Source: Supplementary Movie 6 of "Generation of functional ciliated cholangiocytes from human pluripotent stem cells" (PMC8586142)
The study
The authors differentiate human pluripotent stem cells in stages into cholangiocytes, grow them as monolayers or as hollow 3D cysts, and test whether they behave like bile duct cells, including their calcium signalling. ATP is present in bile and can act on P2Y receptors of cholangiocytes.

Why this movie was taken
It tests ATP on cysts plated down on a surface, as a 2D counterpart to intact 3D cysts. The cells come from a human embryonic stem cell line carrying the calcium sensor GCaMP3 (green, brighter when intracellular calcium rises). Cysts were plated in fibronectin-coated chambers 2 days earlier, where they attach and form a monolayer, and were put in Tyrode buffer. ATP is the stimulus (20 µM in the methods); the moment of addition is not stated. Single green panel, confocal microscope. The printed clock runs from 0:00 to 2:05, presumably minutes:seconds. No scale bar is visible.

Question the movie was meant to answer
Does GCaMP3 fluorescence in plated cholangiocytes change when ATP is given, and if so, when and where?

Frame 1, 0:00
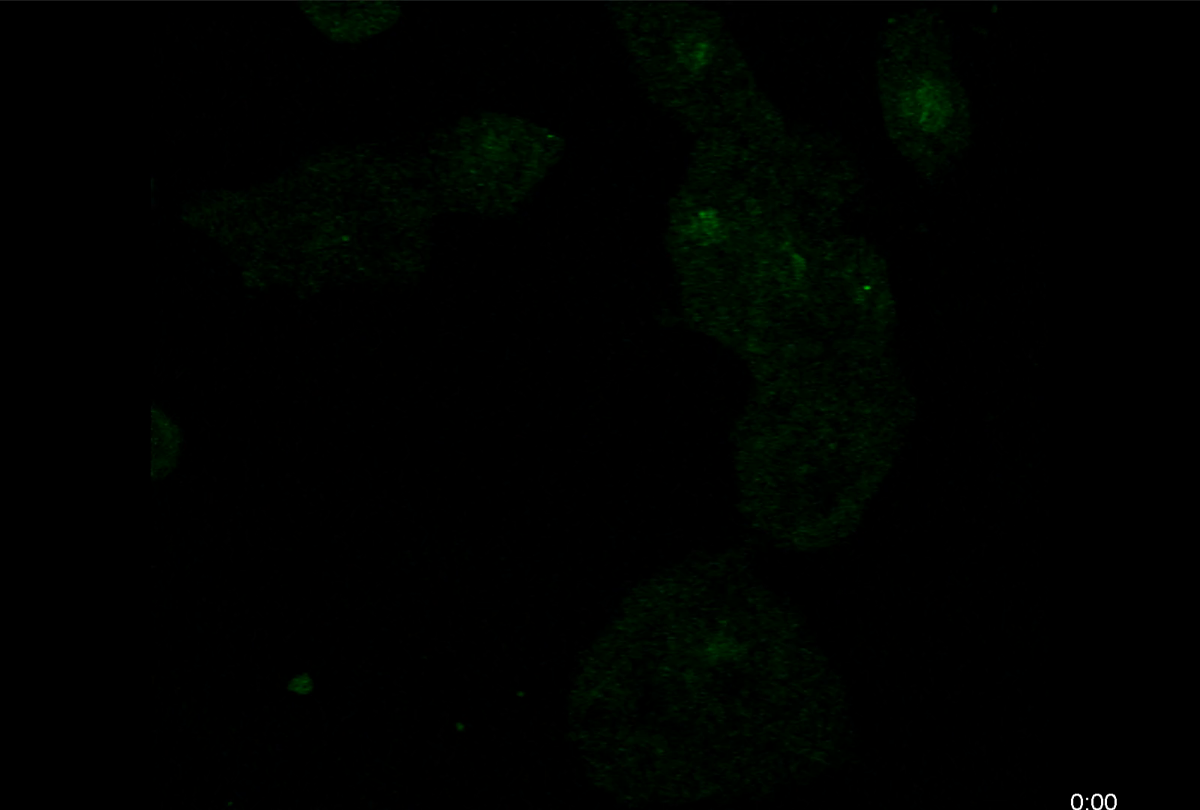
These stem-cell-derived cholangiocytes are at rest, with low cytosolic calcium: GCaMP3 is only faintly fluorescent in every cell, and no cell or group stands out as active. Two days after the cysts were plated on fibronectin, the cells lie flattened as spread islands, with one elongated group of several cells in the centre, smaller patches around it and bare substrate between. The hollow cyst has been opened out, so the bath probably reaches the apical membrane that would otherwise face the lumen.

In bile ducts, ATP in bile binds P2Y receptors. Those coupled to Gq activate phospholipase C, and the resulting IP3 releases calcium from the endoplasmic reticulum; in native cholangiocytes this drives chloride and fluid secretion. Pumps then return calcium to the stores or out of the cell. GCaMP3 reports the cytosolic part of this cycle, so the test is whether added ATP makes these cells brighten, and whether they do so together or cell by cell.

Some cells have a slightly brighter patch, clearest in the single cell beside the central island. This could be sensor accumulated near the nucleus, thicker cytoplasm or autofluorescence; one frame cannot show that it is local calcium release. The dimness suggests ATP has not yet acted.

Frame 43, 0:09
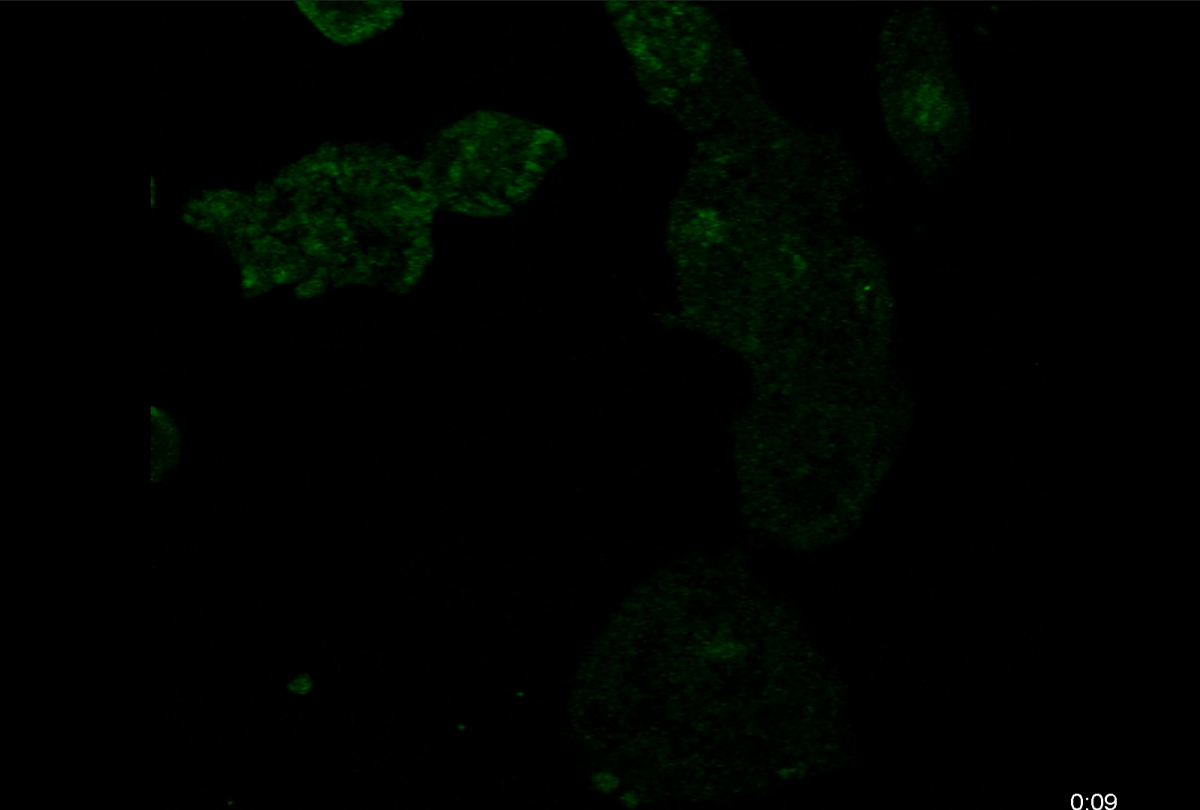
Cytosolic calcium is rising in some of the cholangiocytes while others stay at rest, so the response begins cell by cell. In the irregular cell of the pair beside the central island, GCaMP3 brightens at a small interior patch at about 0:03 and at several sites along the margin from 0:04, then across most of the cell over the next few seconds. Such recruitment of scattered sites fits IP3-driven release spreading between clusters of ER channels, though calcium entry could contribute. The signal stays mottled, perhaps because organelles exclude the cytosolic sensor.

Its partner brightens first at a patch on its free side margin at 0:04 and then at the corner farthest from their contact, which argues against simple gap-junction transfer. A separate nearby cell follows at about 0:05 and the far part of the island's upper end at about 0:06, whereas most of the island and the single cell beyond it remain dim. The large cell below shows only small marginal spots at 0:09. ATP has probably reached the cells, unevenly or with differing receptor sensitivity; spontaneous activity is less likely but not excluded.

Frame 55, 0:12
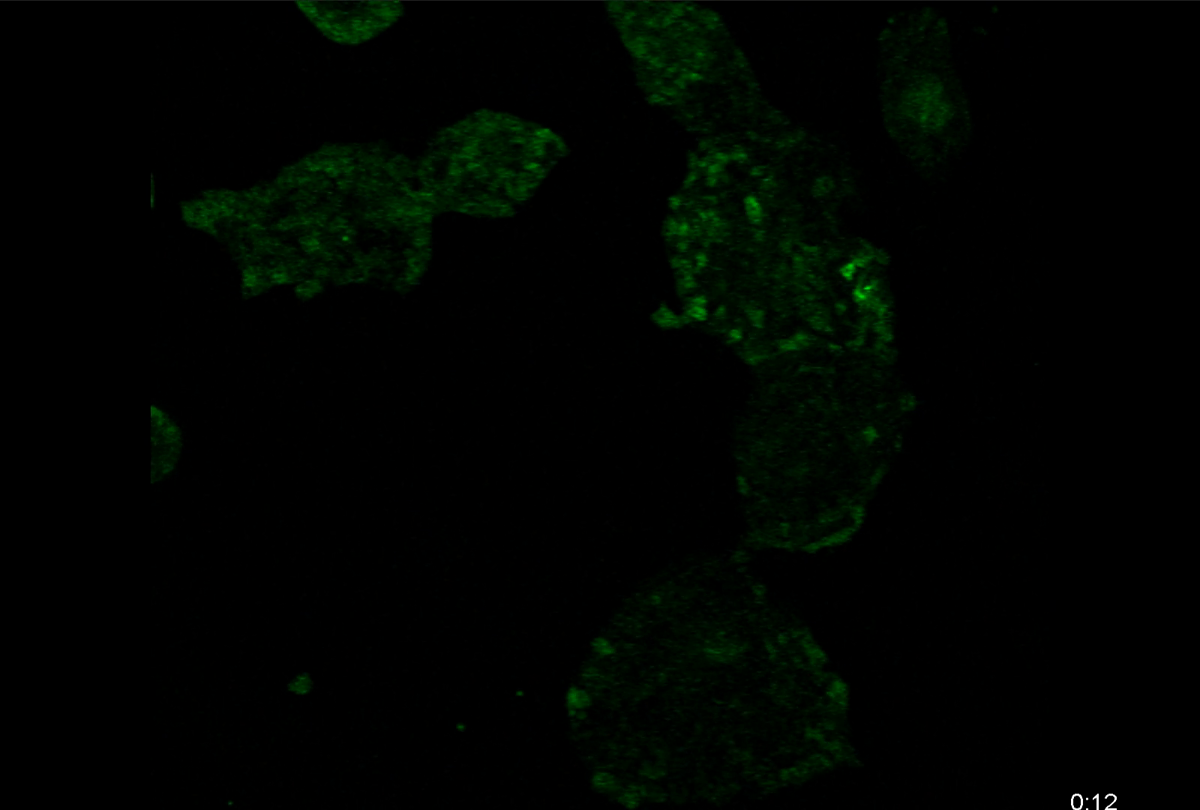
The calcium response now recruits most of the central island and the large cell below it, and in these cells it starts mainly at the margins. In the middle of the island, GCaMP3 brightens along one free edge and at a few inner spots at about 0:10, at the opposite edge by 0:11, then along the contact with the lowest cell. The large cell gains spots around its rim while its interior stays dim.

Edge-first onset is expected if P2Y receptors make IP3 at the plasma membrane and thin margins have little volume to fill. Calcium entry would look similar: in mouse cholangiocytes, blocking the ATP-gated channel P2X4 roughly halves the response to added ATP (PMC8548913).

The lowest island cell brightens most along its far free edge, not at its contact with the active neighbour. With the large cell responding at nearly the same time, this favours a stimulus in the bath over a wave relayed through gap junctions. The irregular early cell has just peaked, while its partner is still reaching its maximum. A cell at the field edge on their far side is only slowly brightening, so ATP cannot simply be sweeping across from that side in a straight front. The single cell beyond the island still shows no clear rise.

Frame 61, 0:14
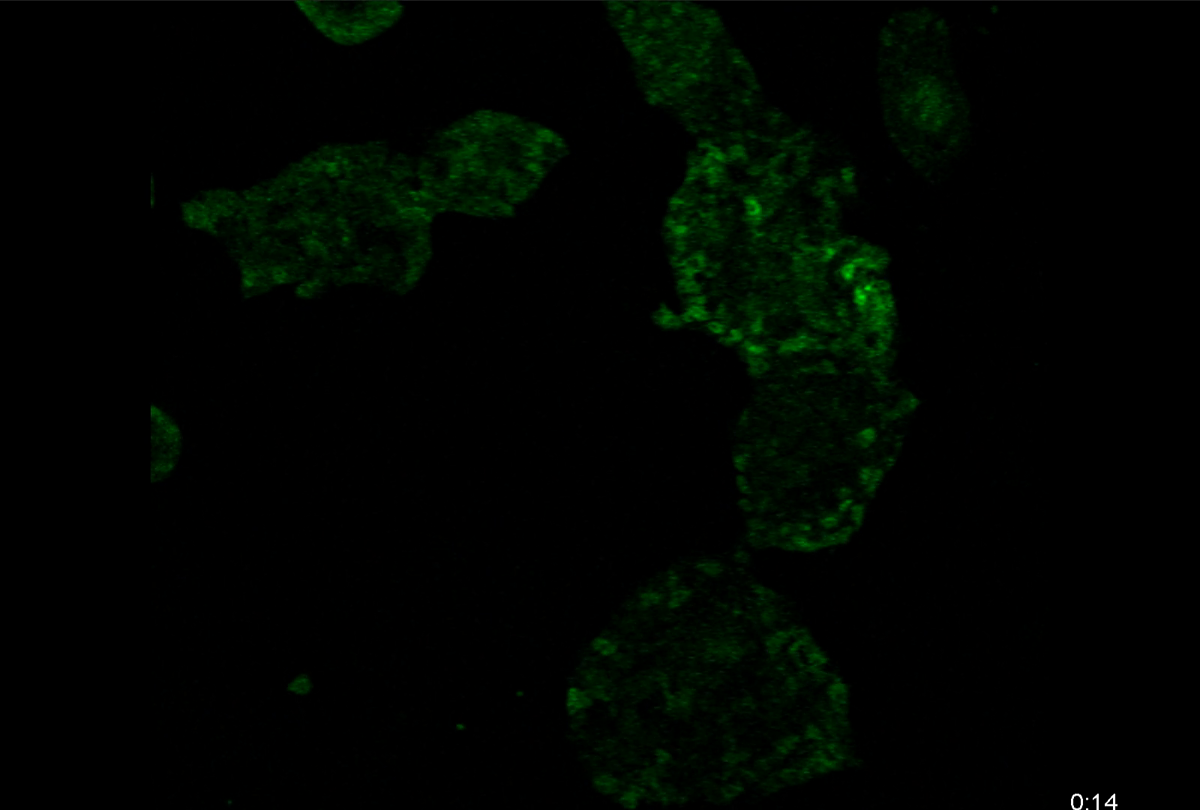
The island and the large cell below it are still in the rising phase of the calcium response, while the irregular cell of the early pair is starting to recover. Its partner holds a plateau. In the middle of the island, GCaMP3 strengthens along the free edge that was already brightest, then around 0:13–0:14 appears along the stretch of that side nearer the upper end, which had been dim. The lowest island cell gains a row of spots along its far and lateral edges, yet stays dim inside and just beneath its active neighbour, again arguing against relay across that contact. The large cell's spots now ring most of its rim, with the first faint patches inside.

Many marginal spots persist for a second or more. Single IP3-receptor puffs last only tens of milliseconds at half height (PMC9996433), so these spots probably mark sustained release or entry, or puffs repeating faster than the movie resolves. The irregular cell's slight dimming is consistent with pumps beginning to clear calcium. The single cell beyond the island is only just starting to change.

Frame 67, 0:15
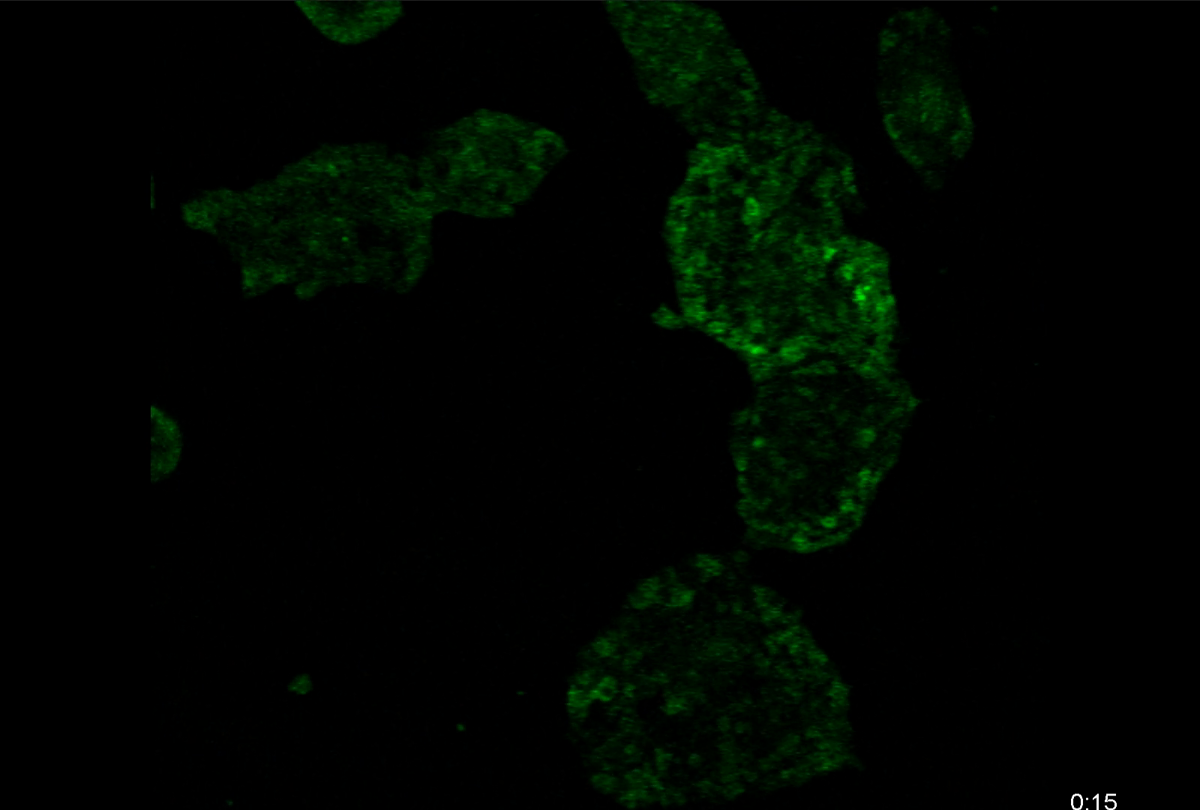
The last quiet cell now joins the response: the single cell beyond the island raises its calcium, starting as before at its margins. GCaMP3 brightens along both sides of its lower end and at a spot near its upper edge between 0:14 and 0:15. The cell has no visible contact with the island, so gap junctions cannot easily explain this. Late arrival of ATP, lower receptor sensitivity or ATP released by the responding cells could each account for the delay. Its old central patch does not brighten along with the margins. Thicker cytoplasm full of working sensor should brighten too, so the patch more likely holds autofluorescent material or sensor that no longer responds to calcium.

In the middle of the island, calcium spreads inward and toward the upper end, making the signal more even. The lowest cell gains an interior spot near its side edge, and the large cell's marginal patches widen inward, though both centres remain dimmer. The irregular early cell declines slowly, while its partner still holds its plateau.

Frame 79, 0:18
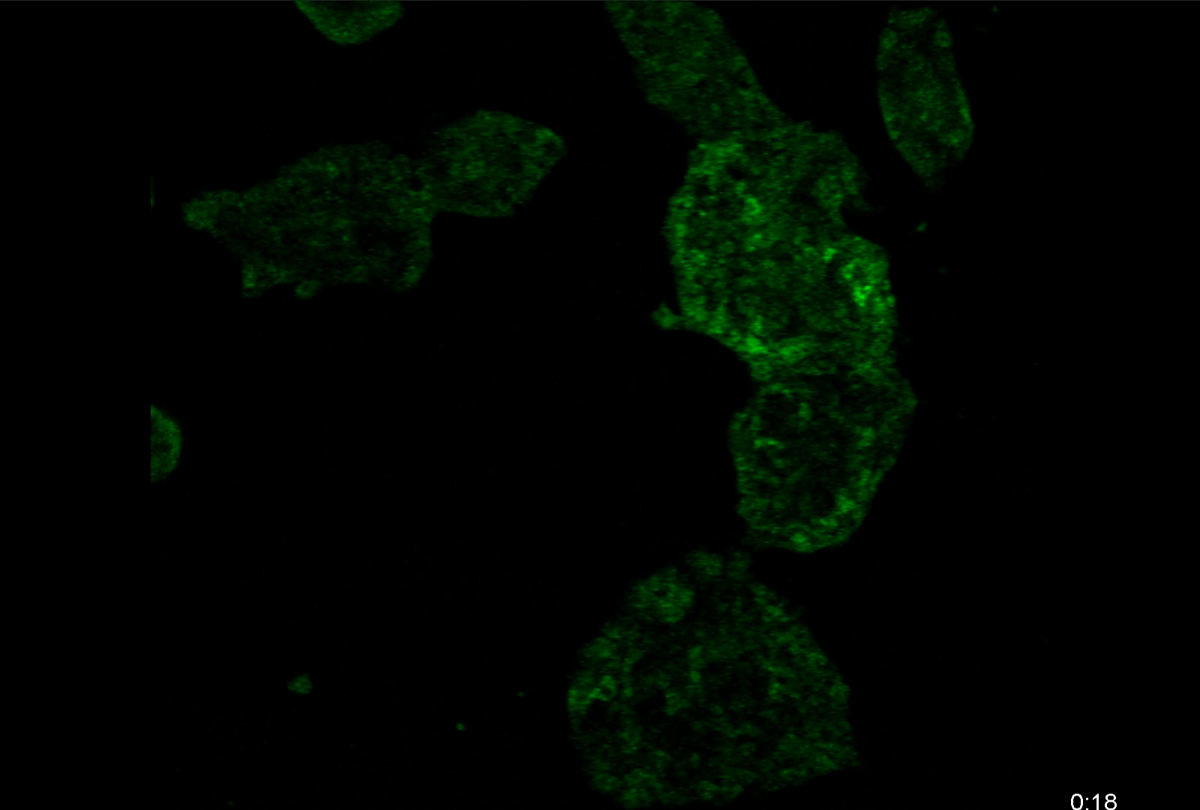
The cholangiocytes are now at different stages of the same calcium response: the later responders are filling inward, the middle of the island is still gaining signal, and the early pair is recovering. In the lowest island cell, the interior spot near its side edge lengthens into a streak around 0:16, and by 0:18 GCaMP3 patches reach much of the formerly dim cytoplasm, including some beneath the active neighbour. Because this filling follows the rise at the free edges, it still looks like the cell's own response, though late help across the contact is possible. IP3 and calcium diffusing inward probably recruit deeper ER channels.

The large cell also gains interior patches, while the single cell brightens around more of its rim and inside. In the middle of the island, the brightest free edge levels off while the interior keeps filling. Within the island's upper end the phases differ as well: the far part, which rose first, begins to dim, while the part next to the middle is still brightening. Both cells of the early pair now dim, consistent with clearance beginning to exceed supply in the earliest responders.

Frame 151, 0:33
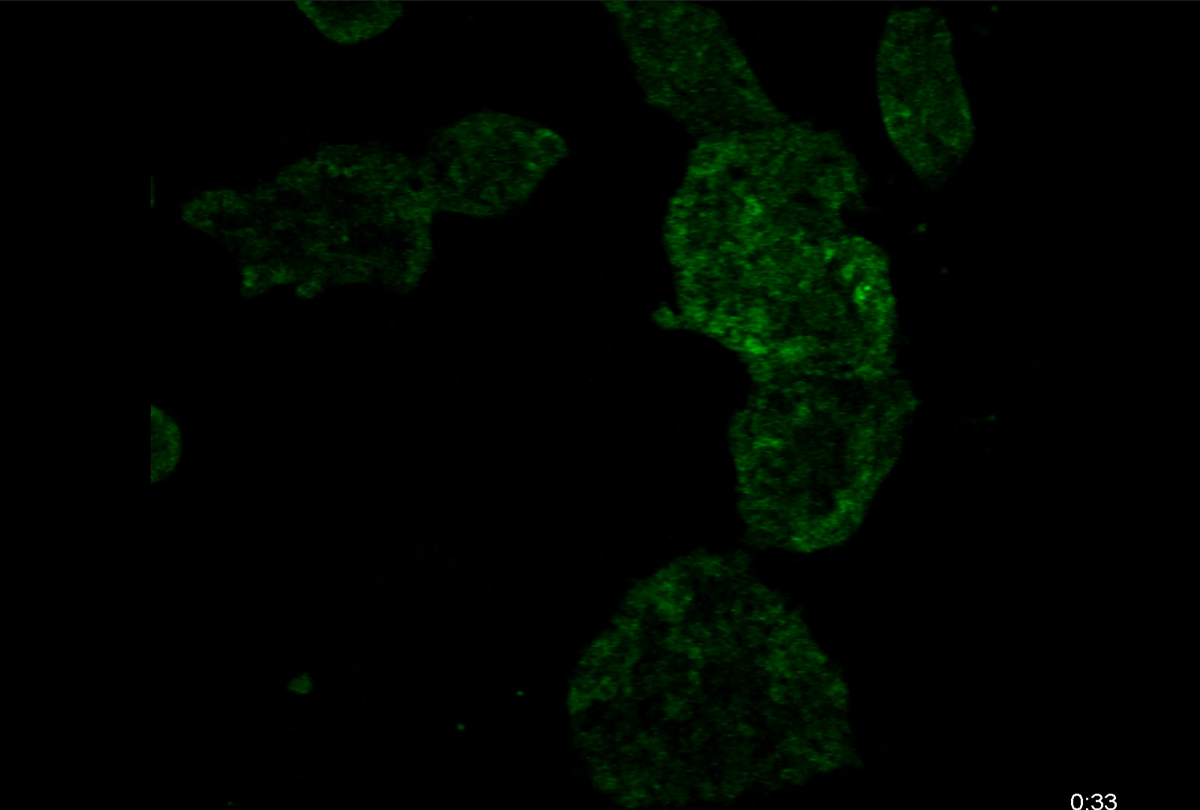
The cholangiocytes complete their staggered calcium peak and enter a slow, sustained phase. The middle of the island peaks at about 0:20, the single cell near 0:21, and the lowest cell and large cell only at about 0:26, as their interiors finish filling and marginal contrast evens out. GCaMP3 then begins to fall slightly.

The first responders do not all decay smoothly. The partner cell of the early pair dims until about 0:26 and then brightens again by roughly a tenth over eight seconds, and the separate cell near it does the same. A small focus at the contact between the middle of the island and the lowest cell, and another in the island's upper end, dim and flare again at about 0:27–0:28. These look like weak or local second calcium rises; no cell repeats the full response.

GCaMP3 lets go of calcium in well under a second (PMC4630588), so the persistence elsewhere probably reflects calcium that is still elevated, with continued IP3 production or calcium entry offsetting the pumps. The brightest patches near the island's free edges hold their positions, which could be thicker cytoplasm or concentrated sensor.

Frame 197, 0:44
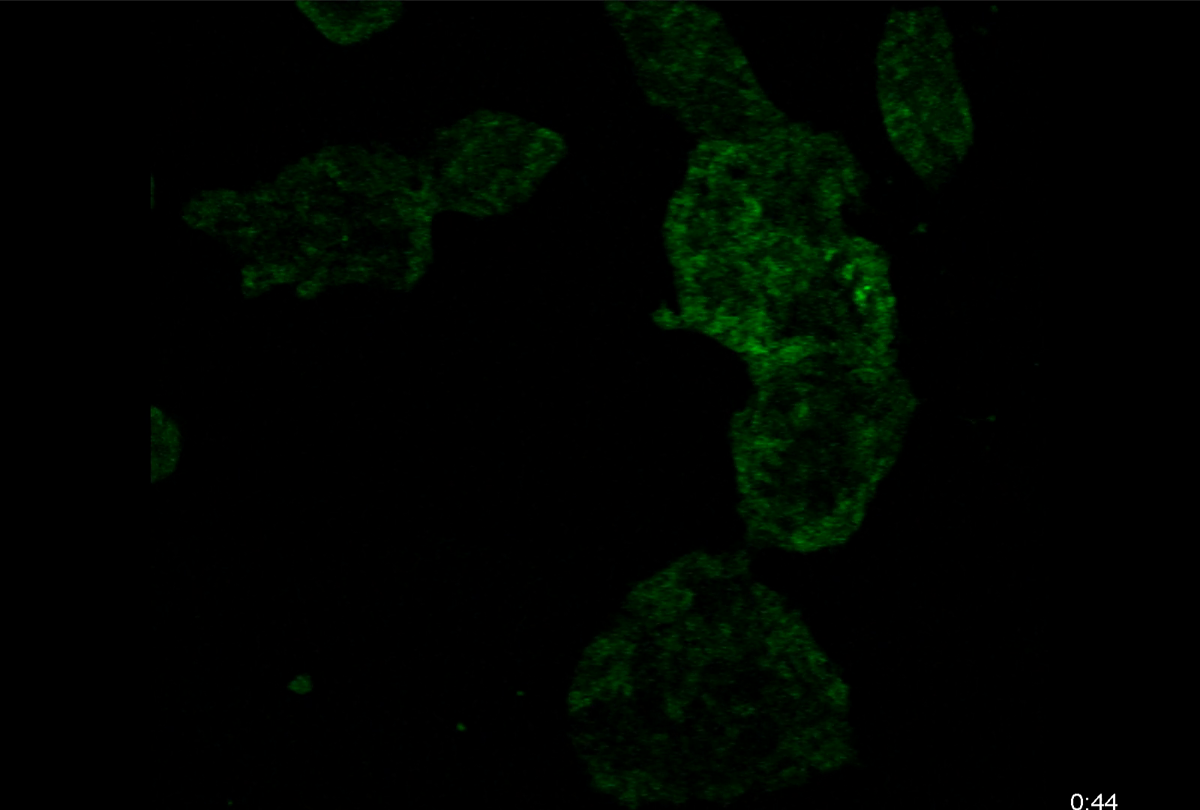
The cholangiocytes are clearing calcium slowly and unevenly, with no new rise across any whole cell. The large cell leads: about 40% of its remaining GCaMP3 rise is lost, especially across its interior. The other cells lose only about 10–20%, the lowest cell slightly more than the early pair, and the middle of the island remains the brightest region. Bleaching may contribute, but the uneven decline suggests that the balance between calcium supply and pumping differs among cells. Falling IP3 as P2Y receptors desensitise could explain the slow loss, with store-operated entry sustaining what remains.

The two small foci, at the contact above the lowest cell and in the island's upper end, have sunk back to about their resting brightness while the cytoplasm around them is still bright. They can therefore clear calcium well ahead of their surroundings, if the change is calcium rather than movement.

Within the middle of the island, a zone just inside the persistently bright free edge gradually darkens, and the centre of the lowest cell also stays dim. These could be nuclei, from which GCaMP3 is largely excluded in other cells, or local recovery.

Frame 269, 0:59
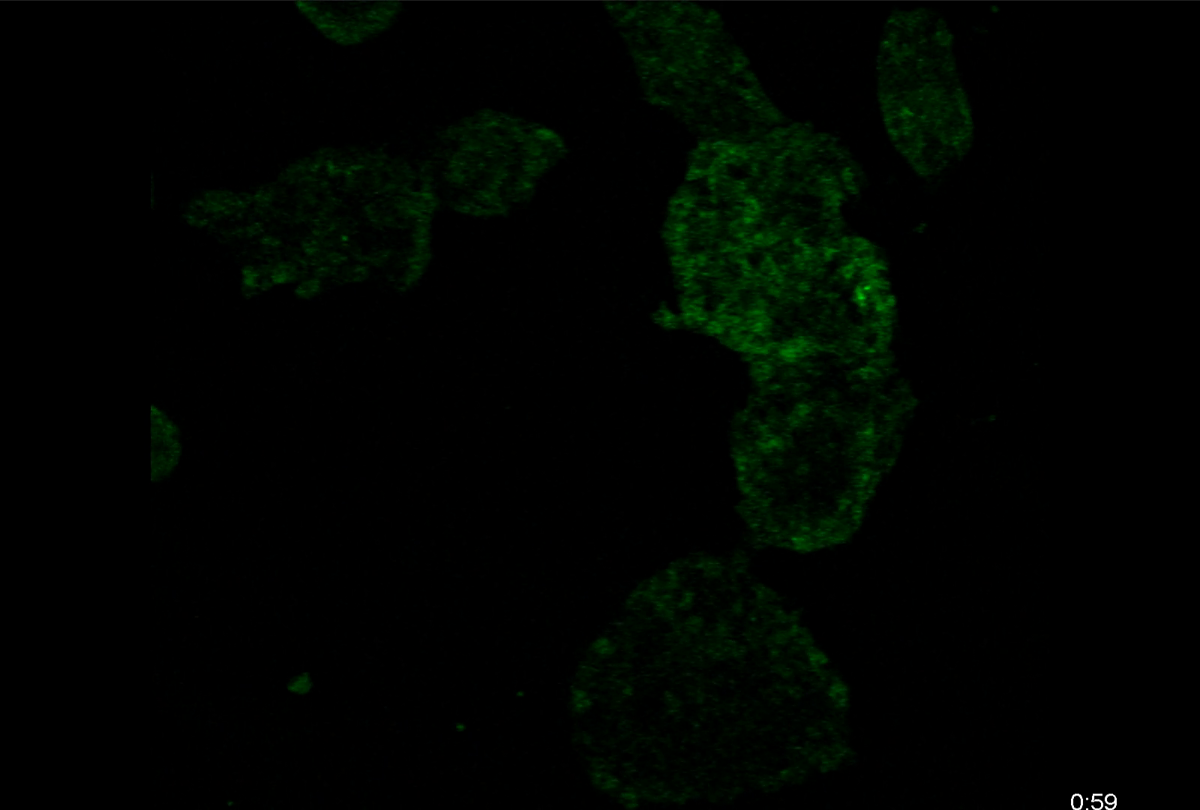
The cholangiocytes keep clearing calcium, and the large cell is furthest along: its interior GCaMP3 signal is very dim by 0:59, while small spots around its rim stay visible. The margin, where the rise began, is thus also where signal lasts longest. Continued calcium entry there while deeper stores refill could do this, but so could sensor or organelles concentrated at the edge. The single cell and the partner of the early pair also lose nearly half of their remaining rise, the lowest cell about a third, and the middle of the island only about 15%. Such different rates argue against uniform bleaching as the sole cause.

Recovery is not silent everywhere. The focus at the contact above the lowest cell brightens about fourfold within a few seconds, is brightest near 0:48 and falls back, without spreading into either cell; the focus in the island's upper end flares at nearly the same time. Repeated release from a small patch of ER is a likely cause, although a membrane fold moving into focus could mimic it.

The lowest cell's dark centre now stands out as a compact oval, which makes a nucleus more likely there. The zone inside the island's bright edge does not darken further, so a nucleus is less convincing in that place.

